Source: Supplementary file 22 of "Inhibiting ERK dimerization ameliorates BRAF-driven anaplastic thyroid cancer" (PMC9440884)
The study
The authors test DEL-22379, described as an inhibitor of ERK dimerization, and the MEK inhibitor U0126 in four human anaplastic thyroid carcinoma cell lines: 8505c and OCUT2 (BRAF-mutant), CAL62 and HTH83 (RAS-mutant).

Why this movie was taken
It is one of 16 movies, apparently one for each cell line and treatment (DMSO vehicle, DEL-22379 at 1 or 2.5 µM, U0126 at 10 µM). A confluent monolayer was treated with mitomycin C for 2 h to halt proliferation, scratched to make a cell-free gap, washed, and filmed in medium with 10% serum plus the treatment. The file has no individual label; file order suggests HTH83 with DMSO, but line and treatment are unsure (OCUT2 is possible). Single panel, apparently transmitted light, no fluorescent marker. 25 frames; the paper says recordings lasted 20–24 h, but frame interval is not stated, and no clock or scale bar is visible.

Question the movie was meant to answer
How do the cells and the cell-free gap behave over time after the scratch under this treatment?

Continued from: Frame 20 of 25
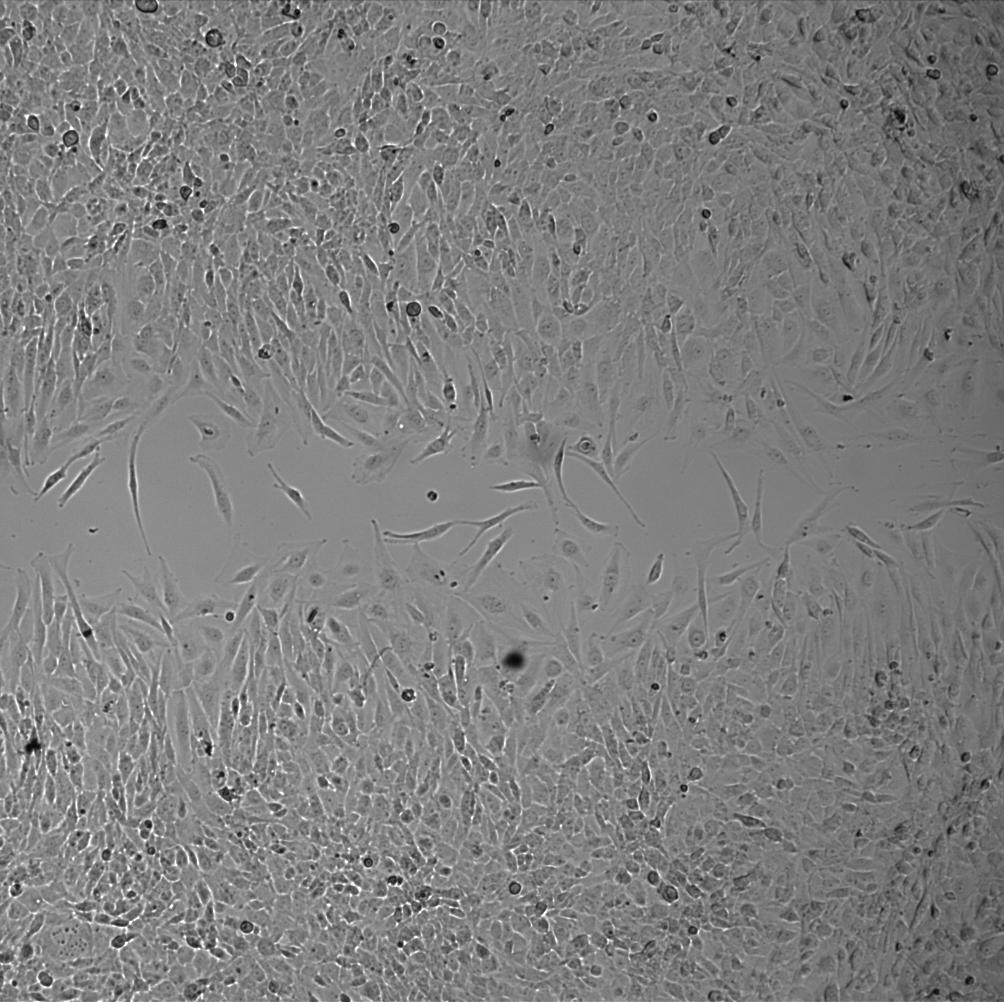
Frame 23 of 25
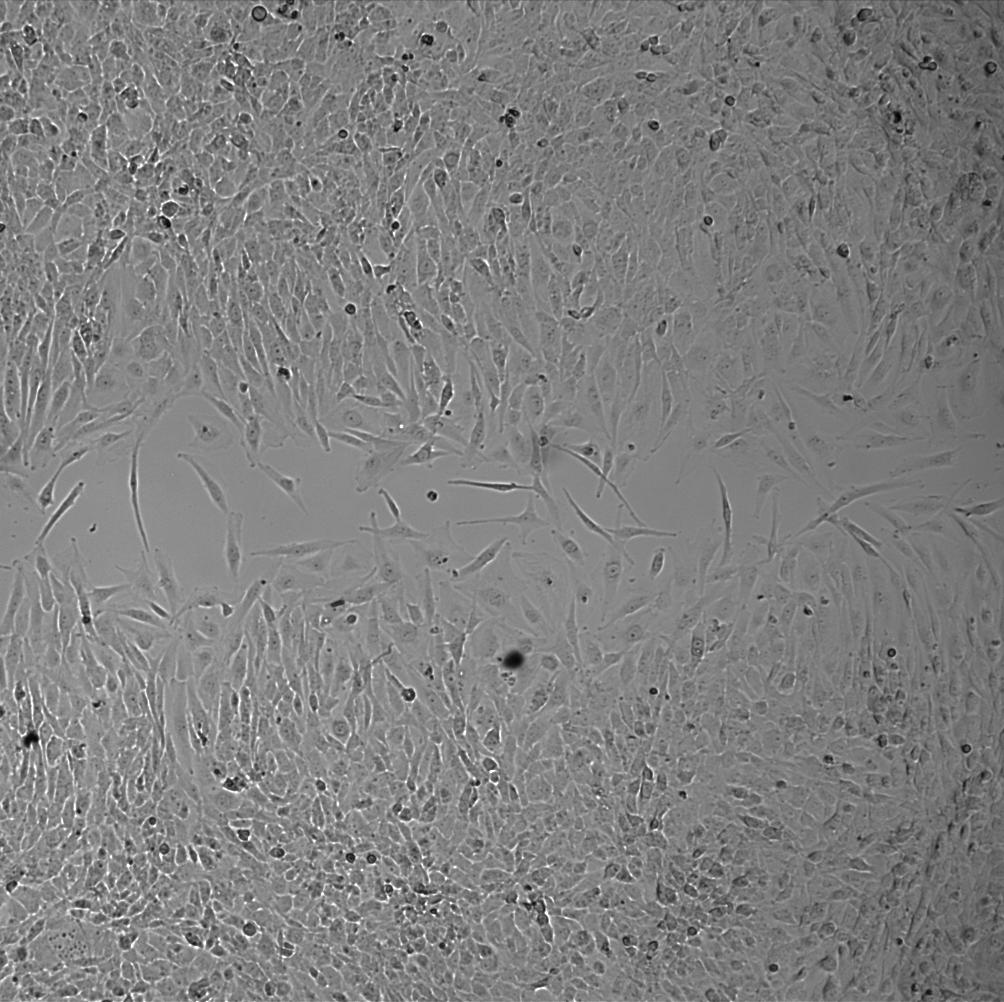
The sheets are still closing the wound, but mainly by cells linking across it; the main edges on the open side move little, and a clear strip survives there. Two spindles from the upper sheet now touch or nearly touch lower-sheet cells. A cell lying obliquely at the lower edge swung to face the gap, moved out and lengthened, and its front nearly meets a spindle coming the other way. This repolarisation shows motility persists late, though other spindles barely moved, so slowing probably reflects local traction and contacts more than general exhaustion.

The spindle that had turned along the gap parted from its new partner by frame 21, and both then carried several arms. The one it had parted from earlier instead lengthened along the gap without branching. Loss of a single front after contact is therefore common but not automatic; it fits contact inhibition, with Rac activity probably split among competing protrusions.

The rounded cell I left undecided in the upper sheet became a dark, irregular clump at frame 22 and then granular fragments, without clear daughters, favouring death over delayed mitosis. Migration continued around it.

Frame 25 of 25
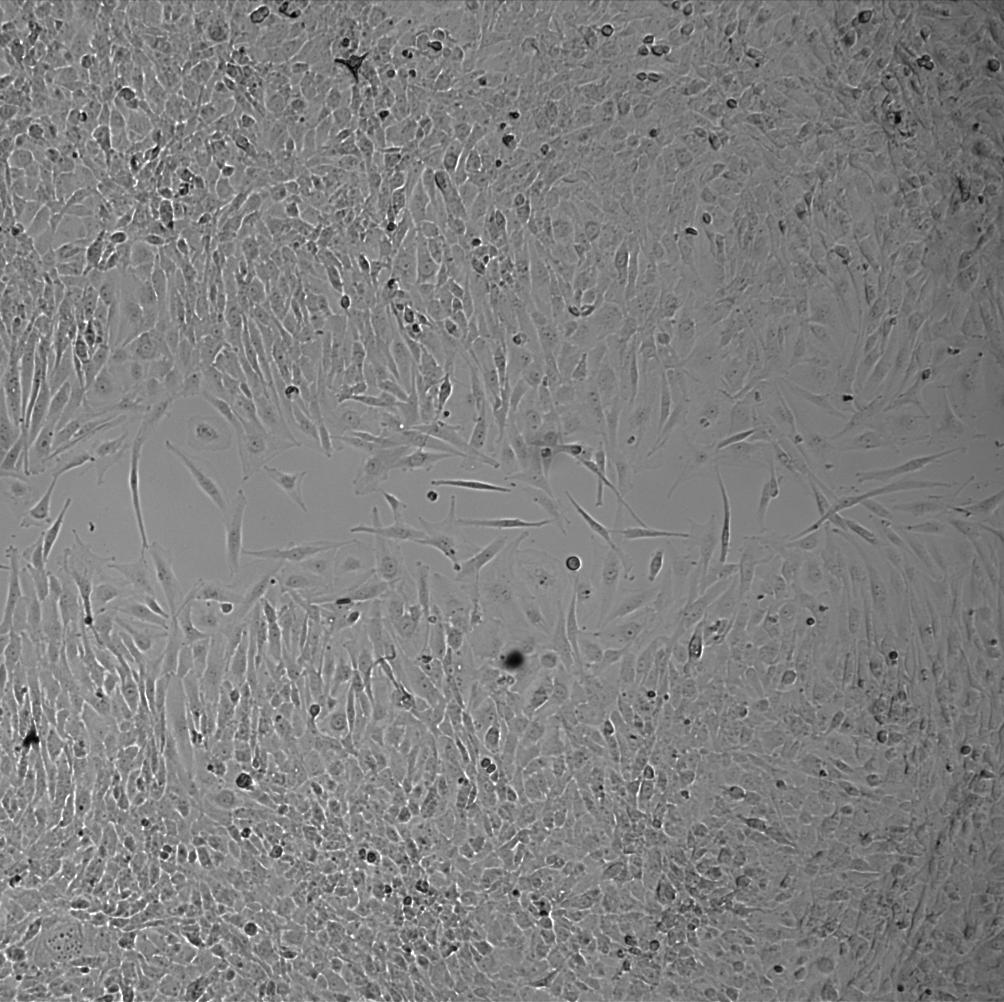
The sheets end the movie with the wound nearly but not fully closed: over these two frames the main edges barely move, and a clear strip survives on the open side. Cells there remodel more than they advance. One spindle reaching up from the lower sheet lengthens to meet its partner from the upper sheet, while a spindle from the upper sheet, its tip already on a lower-sheet cell, shortens and draws its body down toward that sheet. A branched spindle near the centre drops its side arms within one frame and lies along the gap with two tips, so its loss of polarity was temporary, probably ending as one Rac–myosin axis won.

In the lower sheet, a rounded cell becomes a touching pair, good evidence for a late division despite mitomycin. In the upper sheet, a large flat cell contracts into a granular mass and then a dark, spiky remnant, repeating the way other large cells probably died. A spread cell near the lower edge also rounds into a smooth sphere, but recording stops before division or death can be told apart.

Overall, motility was robust and led by loosely cohesive single cells. Without a matched control, this cannot reveal the treatment or its effect.

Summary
The anaplastic carcinoma cells closed most of the wound by crawling, with interior rows loosening to supply the edges. Times assume 25 frames over 20–24 h, roughly one frame per hour. The scraped cells began retracted (frame 1) and re-spread within about an hour, sending lamellipodia into the gap (frame 2). By frame 5 (about 3–4 h) whole cells were moving and about a third of the gap was gone. By frame 14 (about 11–13 h) roughly two-thirds was closed; cells behind the edges had aligned toward the wound, and single spindles led from both sides. From frame 20 (about 16–19 h) cells met across the centre and far side, then shortened, branched or turned. At the end a narrow, partly bridged strip remained.

Elsewhere, Rac- and Arp2/3-driven protrusion, adhesion turnover and RhoA–myosin contraction drive such crawling, supported by RAS–ERK signalling. These molecules were not visible here. Weak cohesion probably allowed the single-cell escapes.

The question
The movie answers the descriptive question clearly. The cells invade from both sides and cover about 80% of the gap by frame 20 and about 90% by frame 25. Advance is fastest in frames 1–5, partly because recovery from the scrape inflates the first gain. It is lower but steady over frames 8–14, then falls to about half. That drop begins before most opposing cells meet, so contact is probably only part of the cause.

It does not show what the treatment does. Three sibling movies of similar-looking cells (supplementary files 23–25) start with gaps of similar width and the same early retraction and re-spreading, so handling rather than drug probably causes that phase. They then diverge: file 24 closes by about frame 16, file 25 is about 96% covered at the end, and file 23 only about half. This movie is thus neither the fastest nor the slowest. If it were the vehicle control, two treated wells would have closed faster, which would be unexpected for ERK-pathway inhibitors, so file order is a weak guide to the label. One movie per condition cannot settle it; labelled files, a known frame interval and replicate wounds would.

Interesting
A rounded cell near the upper edge stayed round while carried forward for at least eleven frames (4–14), then flattened at frame 15 and crawled on undivided. It may have re-adhered, or left a mitotic arrest without dividing (slippage, PMC7098889). I am confident of the event, not the cause. H2B and cyclin B reporters would separate these.

Other rounded cells became pairs within one or two frames (frames 8–9, 10–11, 24–25), so division was not fully halted by mitomycin, while several large cells rounded, turned granular and shrank over about three frames (12–14, 15–17, 16–18, 24–25). Cells already past S phase could explain the divisions, and DNA damage the deaths, perhaps greater in polyploid cells; yet the giant granular cell in the lower sheet persists almost in place (frames 1–25). Confidence is moderate. EdU, DNA and caspase dyes, with and without mitomycin, would test it.

Late invaders often lie along the gap (frames 20, 25), some near scrape-marked plastic (from frame 14); in file 25, with heavier marks, several cells also lie along them. Contact inhibition or guidance by grooves could turn them; I am moderately confident of the pattern only. Comparing scratches with removable-barrier gaps, with cell tracking, would separate these.

